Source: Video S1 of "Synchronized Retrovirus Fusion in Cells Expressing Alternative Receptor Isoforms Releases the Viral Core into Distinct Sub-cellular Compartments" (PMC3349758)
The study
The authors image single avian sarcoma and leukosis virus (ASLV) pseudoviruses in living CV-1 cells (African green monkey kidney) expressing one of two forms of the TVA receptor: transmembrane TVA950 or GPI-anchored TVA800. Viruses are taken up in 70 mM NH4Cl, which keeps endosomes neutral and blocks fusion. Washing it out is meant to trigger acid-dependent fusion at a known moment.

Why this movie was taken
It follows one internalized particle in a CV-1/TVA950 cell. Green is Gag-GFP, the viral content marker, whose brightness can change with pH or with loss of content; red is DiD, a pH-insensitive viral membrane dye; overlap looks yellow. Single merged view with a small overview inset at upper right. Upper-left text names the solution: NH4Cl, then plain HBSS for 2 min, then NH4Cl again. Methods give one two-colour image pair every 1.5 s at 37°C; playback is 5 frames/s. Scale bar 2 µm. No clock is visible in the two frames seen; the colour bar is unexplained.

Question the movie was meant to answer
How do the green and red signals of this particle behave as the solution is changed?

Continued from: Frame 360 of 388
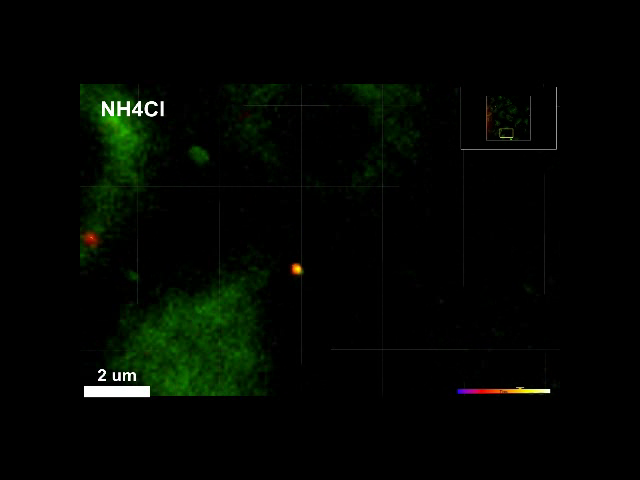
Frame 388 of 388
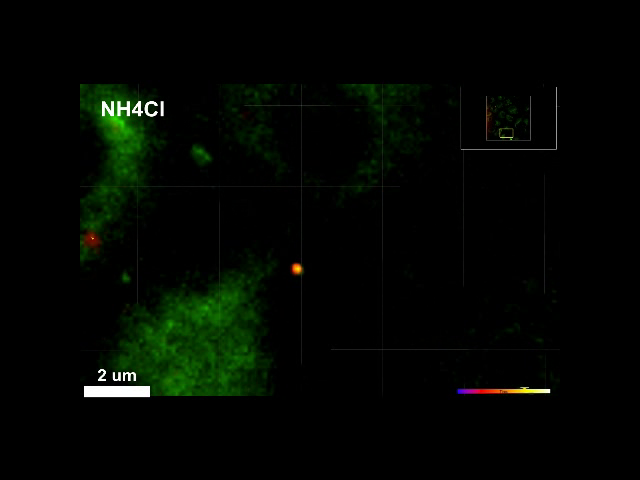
The virus ends the movie unopened as far as Gag-GFP can report, with its carrier at rest. GFP flickers, stronger again relative to DiD near frames 380-383 and weaker near 370 and at 388, but on average it stays about a tenth below its level around frame 350, so the dip at frame 360 was part of a small, slow late loss rather than flicker alone. Bleaching is the simplest cause. Slight re-acidification or minor leakage cannot be excluded. The particle does not measurably move, so the creep around frame 345 was a brief excursion.

Taken together, GFP fell to about a quarter to a third of its first level in HBSS and rose only as NH4Cl returned, while DiD stayed compact. This best fits protons quenching GFP inside an enclosed core. An open pore to the less acidic cytosol should have relieved quenching before NH4Cl came back, though hemifusion, or a pore too small or brief to detect, remains possible. Why acid produced no release in these two minutes is not shown.

The cellular haze brightens slowly although NH4Cl is still present, so it does not simply follow the bath and is not a pH reporter. Beside it, the faint DiD spot reappears near its old position as the GFP spot moves about 0.2 µm, so its disappearance at frame 360 was temporary.

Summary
A virus primed by TVA needs endosomal acid to complete fusion, and NH4Cl withholds it. Through about frame 77, Gag-GFP and DiD stayed bright together in one compact, nearly still spot. Between frames 77 and 82, just before the NH4Cl label vanished at frame 84, GFP stepped down by 15-20% relative to DiD and never regained its first level. It hovered near three quarters of that level to about frame 124, fell steadily, and lay at about 25-30% of it from frame 190 to 226. DiD stayed compact and nearly constant, so protons probably quenched GFP in a closed core. GFP more than doubled between two successive images at frames 226-227 as the NH4Cl label returned, then held near three quarters, slipping to about two thirds by the end. Most Gag-GFP was therefore probably retained. Hemifusion, or a pore too small or brief to detect, would go unseen by GFP. The file repeats each image two or three times (about 155 distinct images), so one movie frame is about 0.6 s at the stated 1.5 s per image pair, or 0.9 s if the labelled HBSS period lasted 2 min. GFP thus declined over roughly 65-100 s and made most of its rebound within about 2 s.

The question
In NH4Cl, Gag-GFP and DiD are strong and colocalized (frames 1-77). In HBSS, GFP falls gradually and partly while DiD persists, leaving the particle DiD-dominated (compare frames 77 and 209). When NH4Cl returns, GFP rises again relative to DiD (frames 227-237; still raised at 345), with the signals together to frame 388. The movie answers this clearly for direction and reversibility. It answers only partly for size and cause: both signals saturate the display in NH4Cl, so the GFP loss is probably underestimated, and there is no separate pH sensor. The companion movie of a fusing virus (Video S2) gives the contrast: its GFP falls to a few percent of its start and stays near a tenth after NH4Cl returns, while a second particle there dims and recovers as this one does. Reversible quenching without bulk content release fits best here. Unfused ASLV particles carrying another pH sensor behave the same way (PMC3739801).

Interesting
1. GFP starts to fall with washout but takes over a minute to bottom out, whereas it rebounds almost at once. In other ASLV work the first acidification after NH4Cl removal hardly needs the V-ATPase, because departing NH3 leaves protons in the endosome and the virus (PMC3739801). Slow fluid exchange, buffering or later pumping may stretch the decline. Confidence is moderate, since solution arrival is unknown. A bath dye and a lumenal pH sensor, with and without bafilomycin, would separate these.

2. GFP recovery is incomplete. Bleaching may explain this, as the neighbouring GFP-channel body loses about 60% over the movie and DiD about 15%; minor content loss or residual acidity could too. Confidence is low to moderate. Measure particles kept in NH4Cl throughout, and use monensin to equalize pH at the end.

3. The cellular haze moves opposite to viral GFP: it brightens about 1.5-fold at washout and fades around the return of NH4Cl, as it also does in Video S2, but rises again late in NH4Cl. Cell shape, focus or autofluorescence could change; the cause is not shown. Confidence is high for the change, low for cause. A z-stack and an unlabelled cell would test this.

4. The virus ends only about 0.2 µm from its start, while a small GFP spot nearby moves farther. Its endosome may be tethered or confined, or the virus may still be at the surface, although reversible acid quenching favours an endosome. Confidence is high for little movement, low for cause. Test with endosome and actin markers, nocodazole and a surface-accessible quencher.

